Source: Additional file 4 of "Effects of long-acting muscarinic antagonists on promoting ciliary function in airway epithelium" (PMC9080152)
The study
The authors test whether inhaled bronchodilators that block muscarinic receptors (glycopyrronium, tiotropium) affect ciliary function in airway epithelium, using treated mice, cultured pieces of mouse trachea and human bronchial epithelial cells.

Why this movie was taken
It is the drug-treated half of a pair; Additional file 3 is the control given PBS. Wild-type female BALB/c mice, 8 weeks old at treatment, received glycopyrronium intranasally (25 µL of 300 µM) once daily for 7 days. On day 8 the trachea was removed, opened to expose the ciliated lining and filmed live at 23–28 °C. Cilia tips were labelled with diluted Indian ink so that single tips could be followed. One greyscale panel, no fluorescent marker. The methods give high-speed recording at 300 frames per second; the file has 301 frames, some apparently repeated, and its playback timing is not stated. No clock or scale bar is visible.

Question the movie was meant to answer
How do ink-labelled cilia tips move after a week of glycopyrronium, in frequency, amplitude and speed of the two strokes, compared with PBS?

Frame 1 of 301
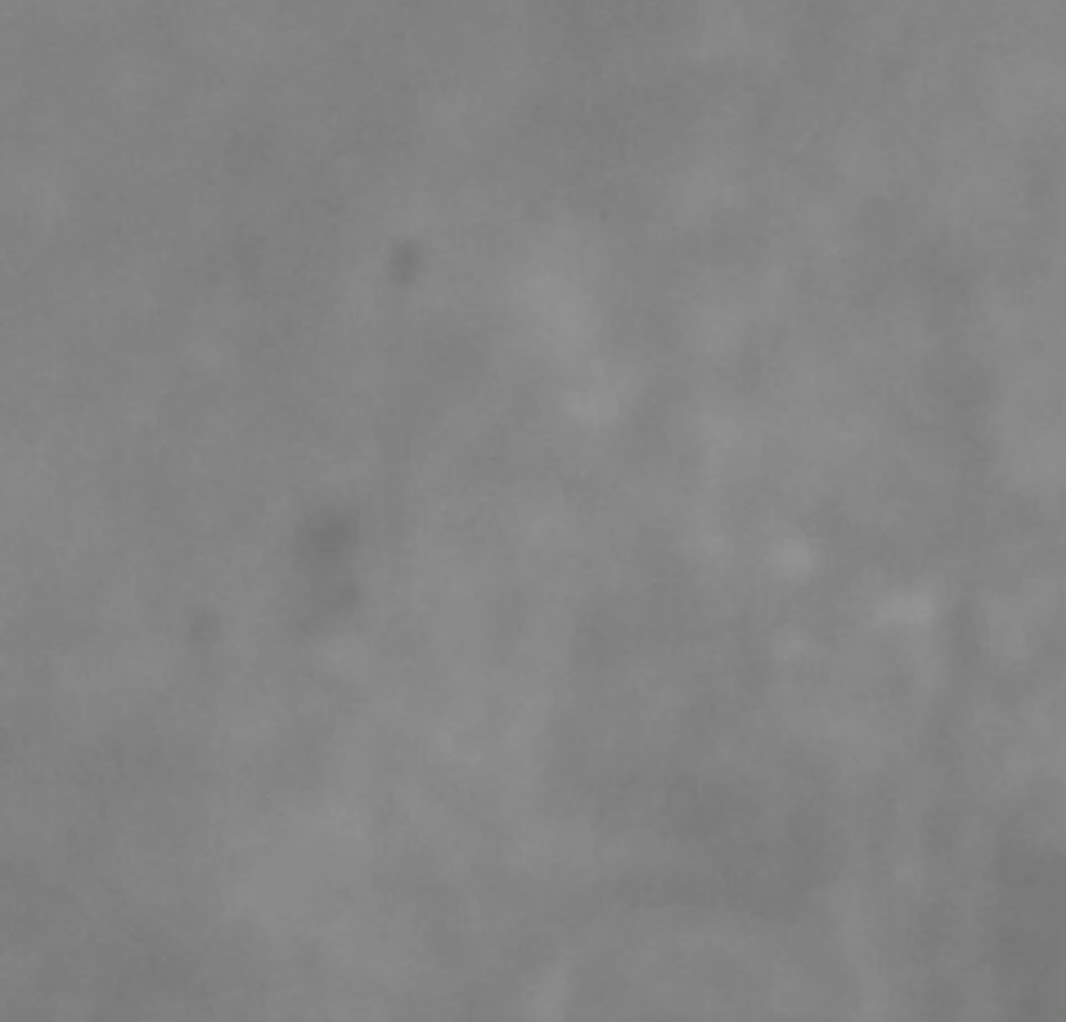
This is the inner lining of a mouse trachea, where multiciliated cells stand among secretory cells and normally sweep mucus toward the larynx. In such cells, each cilium is driven by dynein motors that burn ATP to slide its microtubule doublets. A fast, extended effective stroke pushes the fluid, and a slower, bent recovery stroke returns the cilium close to the cell surface. Acetylcholine from nerves and from the epithelium itself can speed the beat, largely through M3 receptors and calcium, while M2 receptors may oppose this. A week of glycopyrronium blocks these receptors, so the test is whether the beat machinery still runs with normal frequency, reach and stroke speed. At 23–28 °C, any beating should be slower than at body temperature.

At this moment the ciliated surface is marked by only a few ink deposits: a compact spot, a larger two-lobed clump and a fainter speck nearby. The compact spot could sit on a single tip; the clump probably spans several tips or includes ink caught in mucus. The unlabelled cilia blur into a mottled background, so their density and health cannot be judged. A single frame cannot show whether the cilia beat; the deposits' paths will tell, and only the PBS movie can tie any difference to the drug.

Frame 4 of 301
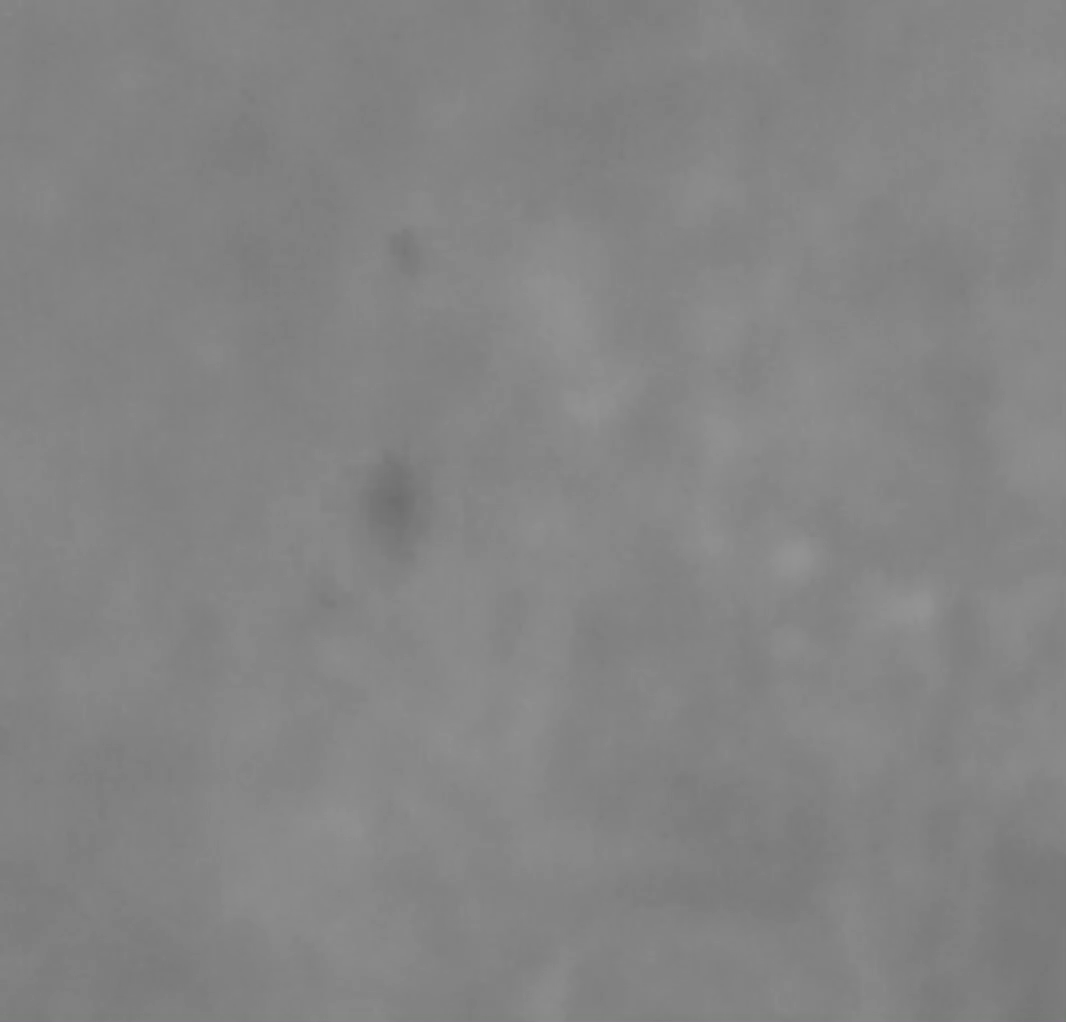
The cilia carrying the larger ink deposit are beating, and seem to have just turned into a faster stroke. The deposit first drifts slightly backward, then reverses and accelerates, ending about one deposit-width from its start. A slow end followed by a quick start is what dynein-driven bending gives when a recovery stroke hands over to an effective stroke, though one partial sweep cannot settle which stroke this is. The deposit also becomes darker and more compact, perhaps because the tips rise into focus as the cilia straighten.

The lower lobe stays behind as a small, faint speck, so the clump is not one rigid body; its parts probably sit on cilia at different phases, or on mucus. The compact spot shifts only slightly, perhaps near a turning point, and the third speck fades, probably out of focus. At 300 frames per second without repeats, this would span about 10 ms, too little for a frequency.

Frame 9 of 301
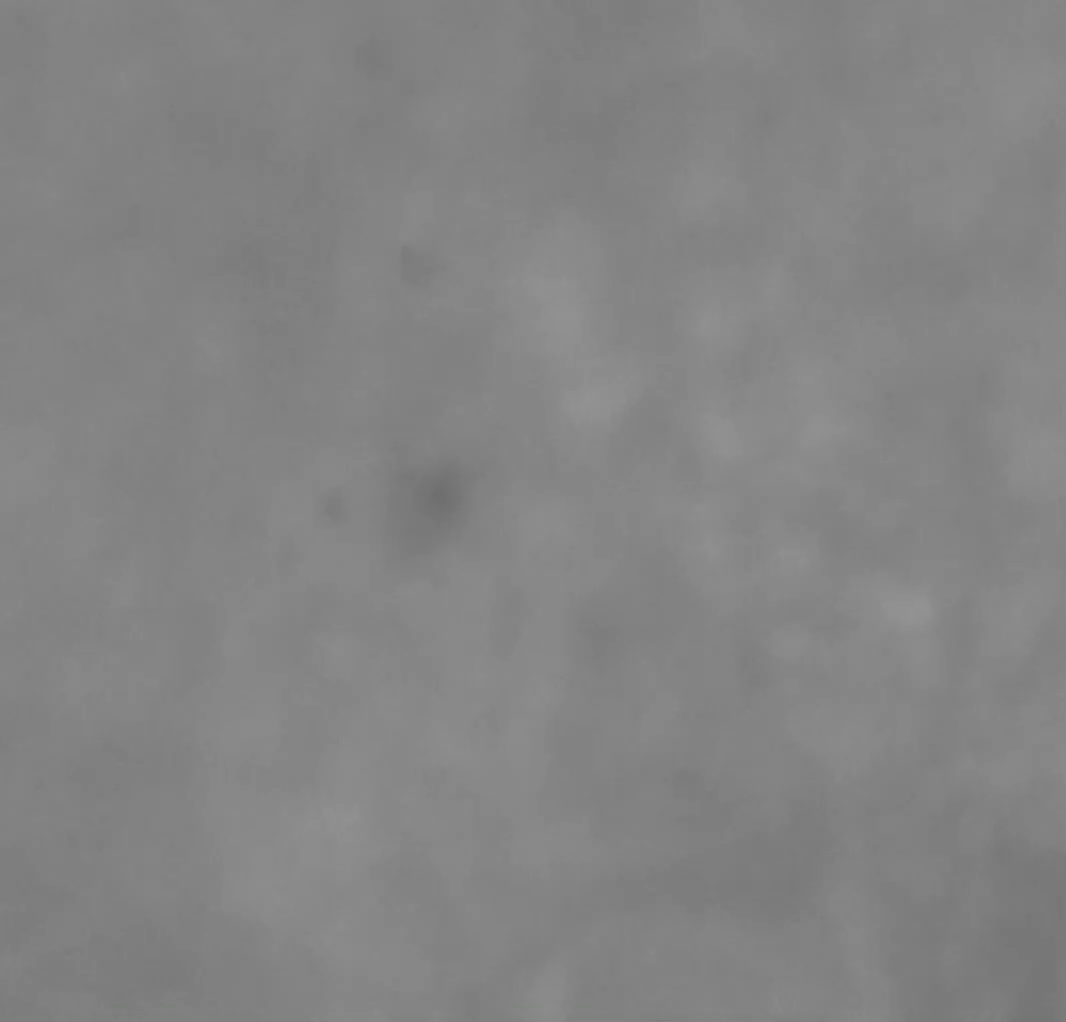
The cilia under the larger deposit finish their fast stroke and enter the turn. Most of the advance comes immediately after the last note; the deposit then slows sharply, stops and edges back slightly. This brake and pause fits dynein activity switching to the opposing side of the axoneme, as other work on cilia suggests, before the bend reverses. The quick sweep and slow turn favour an effective stroke ending, but the return must prove slower to confirm it. As the deposit stalls, a diffuse shadow spreads behind its dark core, probably from tips lagging in phase or dipping out of focus.

Beside it, the small speck fades, then a similar one appears farther along and sharpens while the large deposit is nearly still. If they are the same ink, neighbouring cilia are beating out of phase. The compact spot still creeps only slightly, so a brief turning point now explains it less well; slow recovery, weak beating or ink stuck in mucus are possible.

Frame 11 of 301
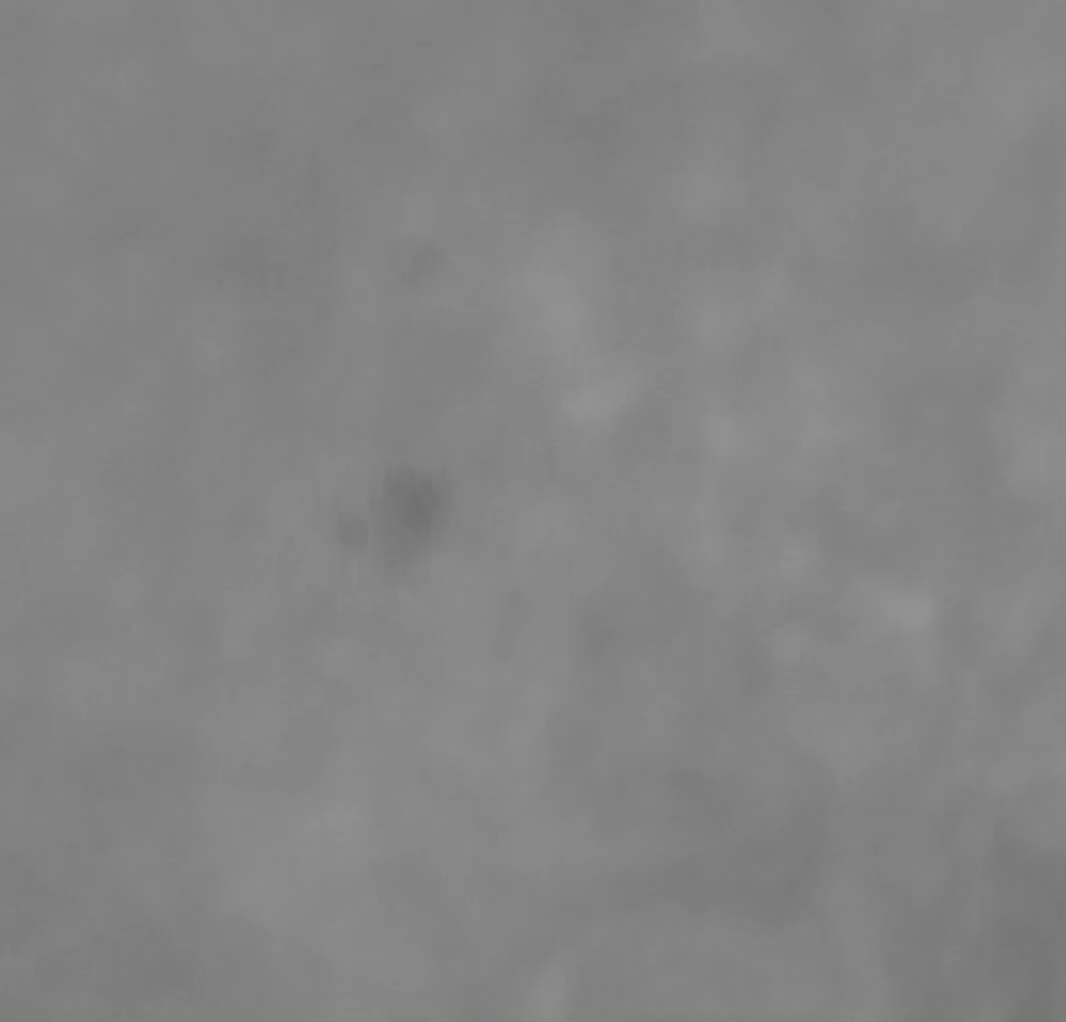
The cilia carrying the larger deposit have begun their return. The dark core barely moves at first, then slides back by roughly a third of the deposit's width, closing on the shadow that trailed it. Counting the stall and slow edging back already seen, the turn has taken about five frames before the reverse bend gathers speed, longer than the forward sweep itself. That suggests a real hold at the end of the stroke before the dyneins on the opposing side take over. This probably begins the recovery stroke, but one clear backward step cannot yet show that it is slower than the forward sweep.

The small speck meanwhile moves the other way, toward the larger deposit, also gaining speed. If it is the same ink throughout, this strengthens the idea that its cilium beats at a different phase. In other ciliated epithelia, fluid coupling between neighbours produces such phase lags; two deposits cannot show whether they form a coordinated wave here.

The compact spot blurs without clear travel, so its cilium still shows no definite stroke.

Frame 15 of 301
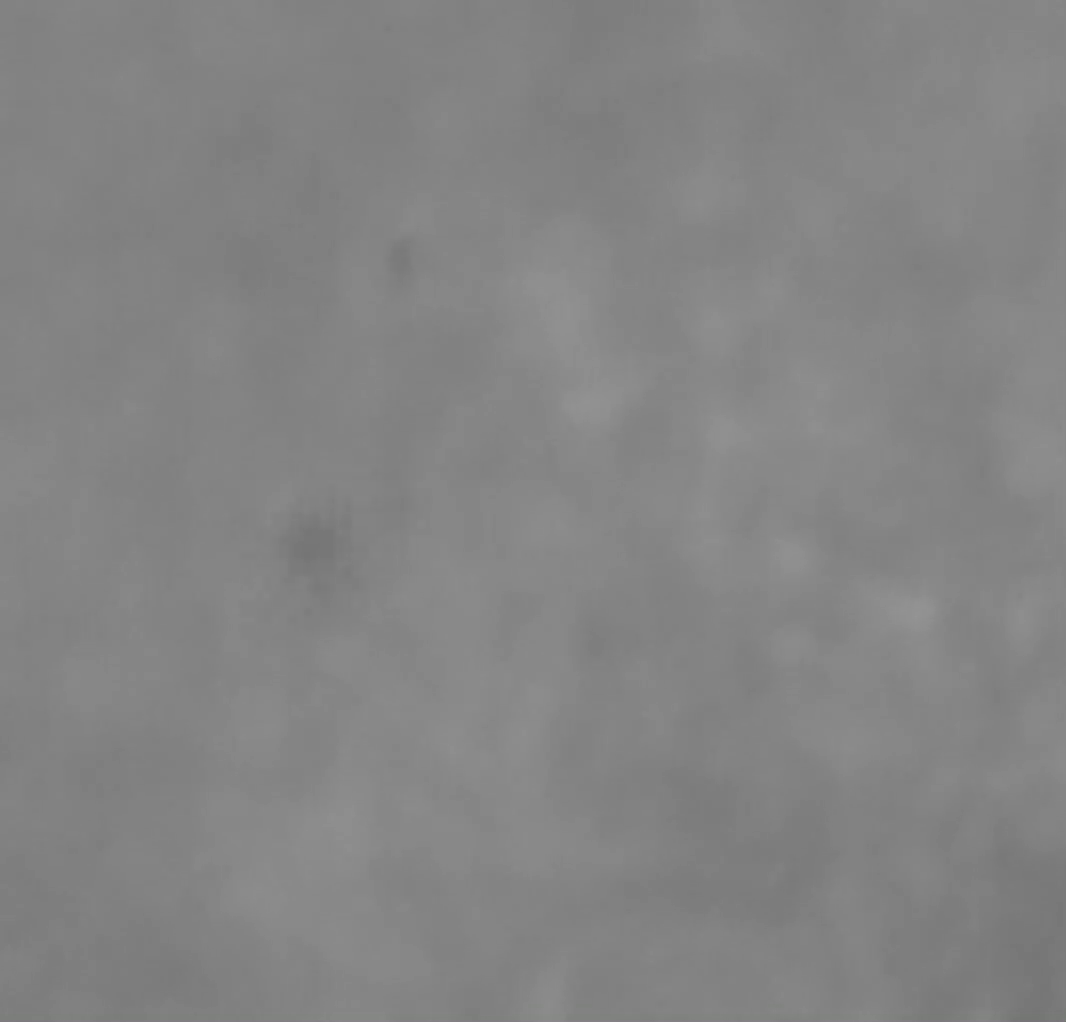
The cilia under the larger deposit now carry it through a sustained return stroke. They move it back by more than one and a half deposit-widths in four frames, fastest over the first two and slowing toward the rear limit. The peak step is little more than half that of the forward sweep, so it fits a recovery stroke, though the turn at its far end is not yet visible. The ink also loosens and spreads late in the return, perhaps because the tips bend toward the cell surface and separate or leave focus.

The small speck merges with the larger deposit as it sweeps back over it and can no longer be followed. A dark patch then shows at the trailing edge, but it could be the speck or part of the clump, so it does not settle whether the speck beats out of phase or is slow or tethered.

The compact spot sharpens and shifts about half its own width in roughly the same direction, then pauses. This corrects my earlier view that it showed no definite stroke: it is probably on a beating tip with a shorter visible excursion, though one shift does not establish a cycle.

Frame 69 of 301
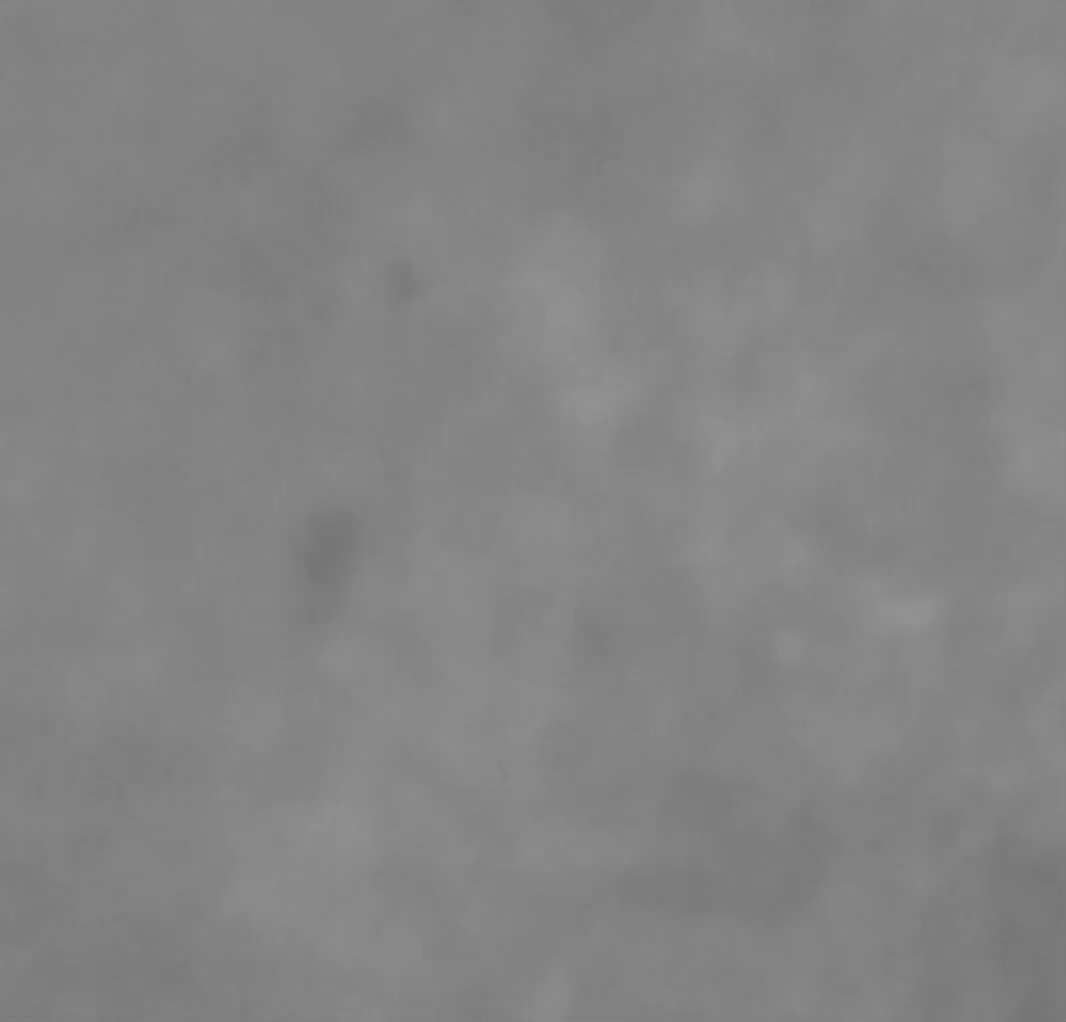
The multiciliated cells keep a regular beat about four cycles later, with the ink still sweeping between nearly the same limits, so the cilia show no sign of stalling or running down. One cycle takes about 14 frames, roughly 21 to 22 beats per second at 300 frames per second. The apparently repeated frames are only a frozen background, because the ink goes on moving through them; the playback timing alone keeps the rate provisional.

The larger deposit leaves its rear limit and covers its path in three to four frames, dwells at the far end for four to five, then returns in five to six at about two-thirds of its forward peak speed. This supports the forward sweep as the effective stroke. The return usually follows a slightly displaced track, as expected if dynein-driven bending swings the recovery stroke aside.

The compact spot is also on a beating cilium: after barely moving in the first cycle it now traces a loop somewhat over half as long, peaking at about the same time or slightly later, so weak or stuck ink is unlikely. The small speck again creeps forward during the large deposit's dwell, favouring a phase-lagged cilium over tethered ink. The beat machinery clearly works after glycopyrronium; whether it is altered needs PBS.

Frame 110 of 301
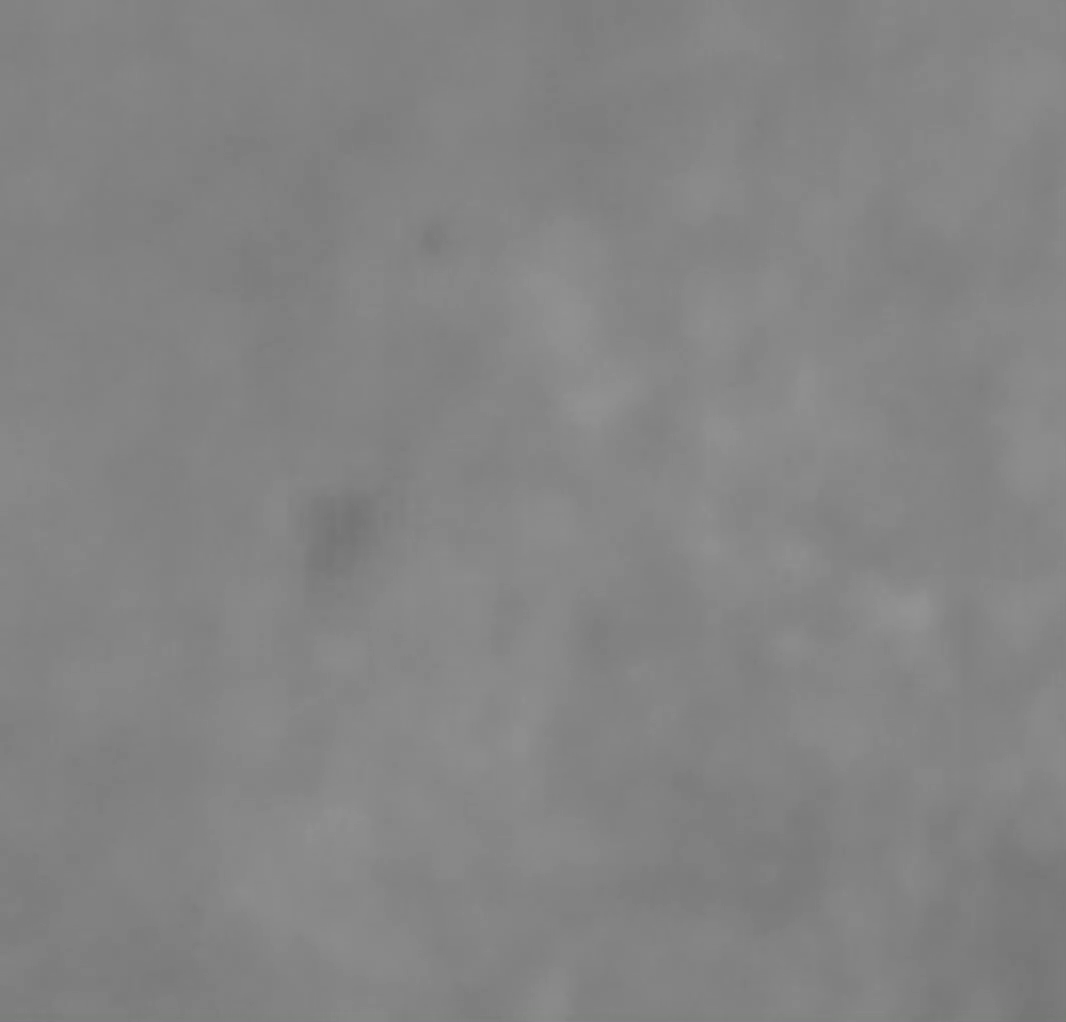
The cilia hold the same rhythm and reach about three cycles later, so their ATP supply and dynein switching show no sign of failing. The larger deposit comes back to nearly the same place and path after 14 frames and keeps its limits, so the provisional rate still stands.

The forward stroke takes three to four frames, the dwell about five and the return five to six. The return's peak speed is about 60 to 80% of the forward peak, which still fits a fast effective stroke and a slower recovery, but the contrast is modest.

The compact spot's path has lengthened to roughly 60 to 80% of the large deposit's, and it peaks together with it or about a frame later, so its reach varies more from beat to beat than its timing. The small speck reappears during the large deposit's forward pause, then merges with it on the return, favouring neighbouring cilia that share a rhythm with a steady phase lag.

Baseline beating may need little muscarinic drive, but drug may also have washed out since dosing.

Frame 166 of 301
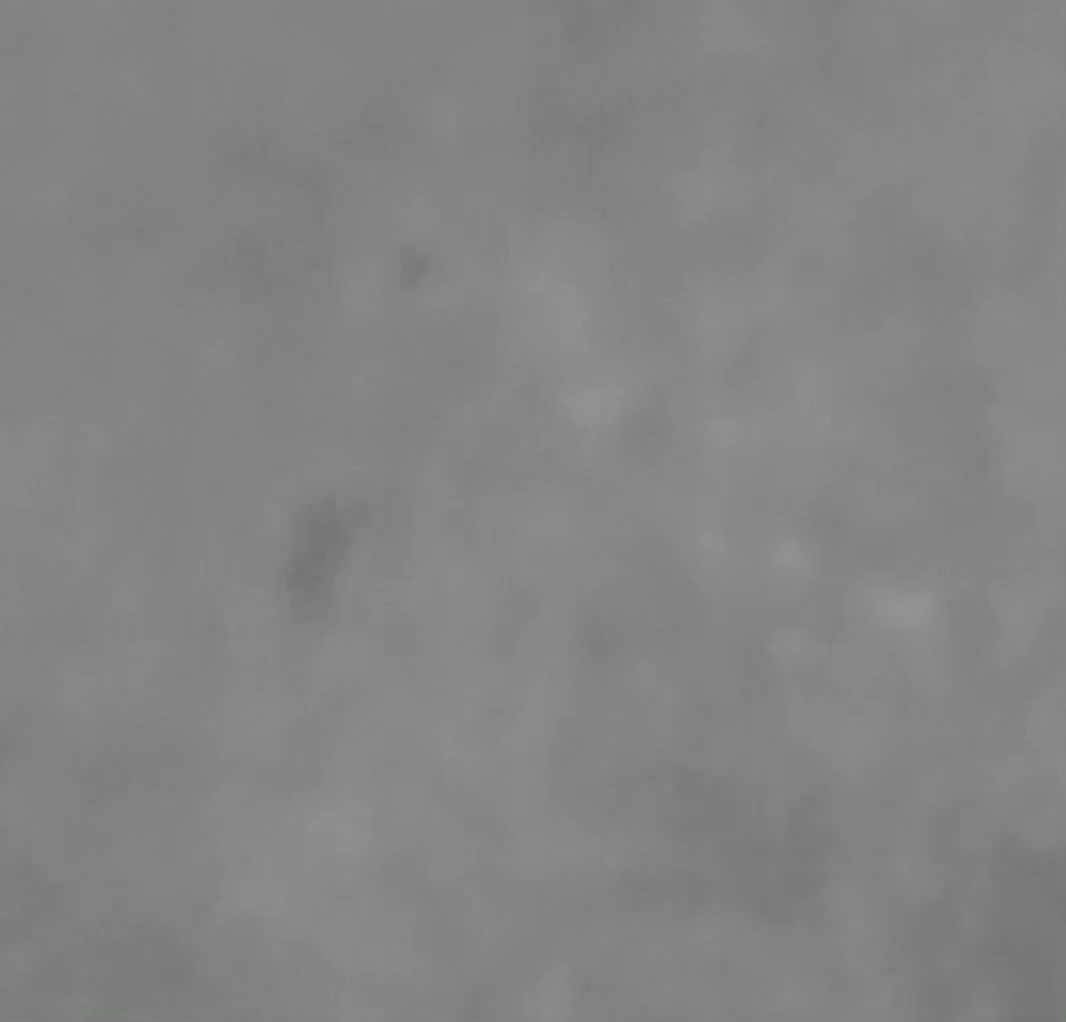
The ciliated cells keep the same beat about four cycles later, with no loss of reach or sign of arrest. The larger deposit returns to almost the same rear position and elongated shape after 14 frames. It is slightly farther through its return than in the previous view, so the period is probably a little under 14.

The larger deposit goes forward in three to four frames, dwells for four to five, then returns in five to six at about three-quarters of its forward peak speed. The stroke asymmetry is therefore slightly weaker than in the first cycles, though the direction of the effective stroke is unchanged.

The compact spot is less regular. Its excursion shrinks to about a third of the large deposit's path for a beat, and in the latest cycle it creeps forward over about eight frames and comes back in about three, the reverse of the larger deposit. Its cilium may follow a different path, be marked at another height, or be dragged by mucus, so it cannot yet support the effective direction.

The small speck again advances during the dwell and meets the larger deposit on its return, so the phase lag persists, consistent with stable coupling between neighbours.

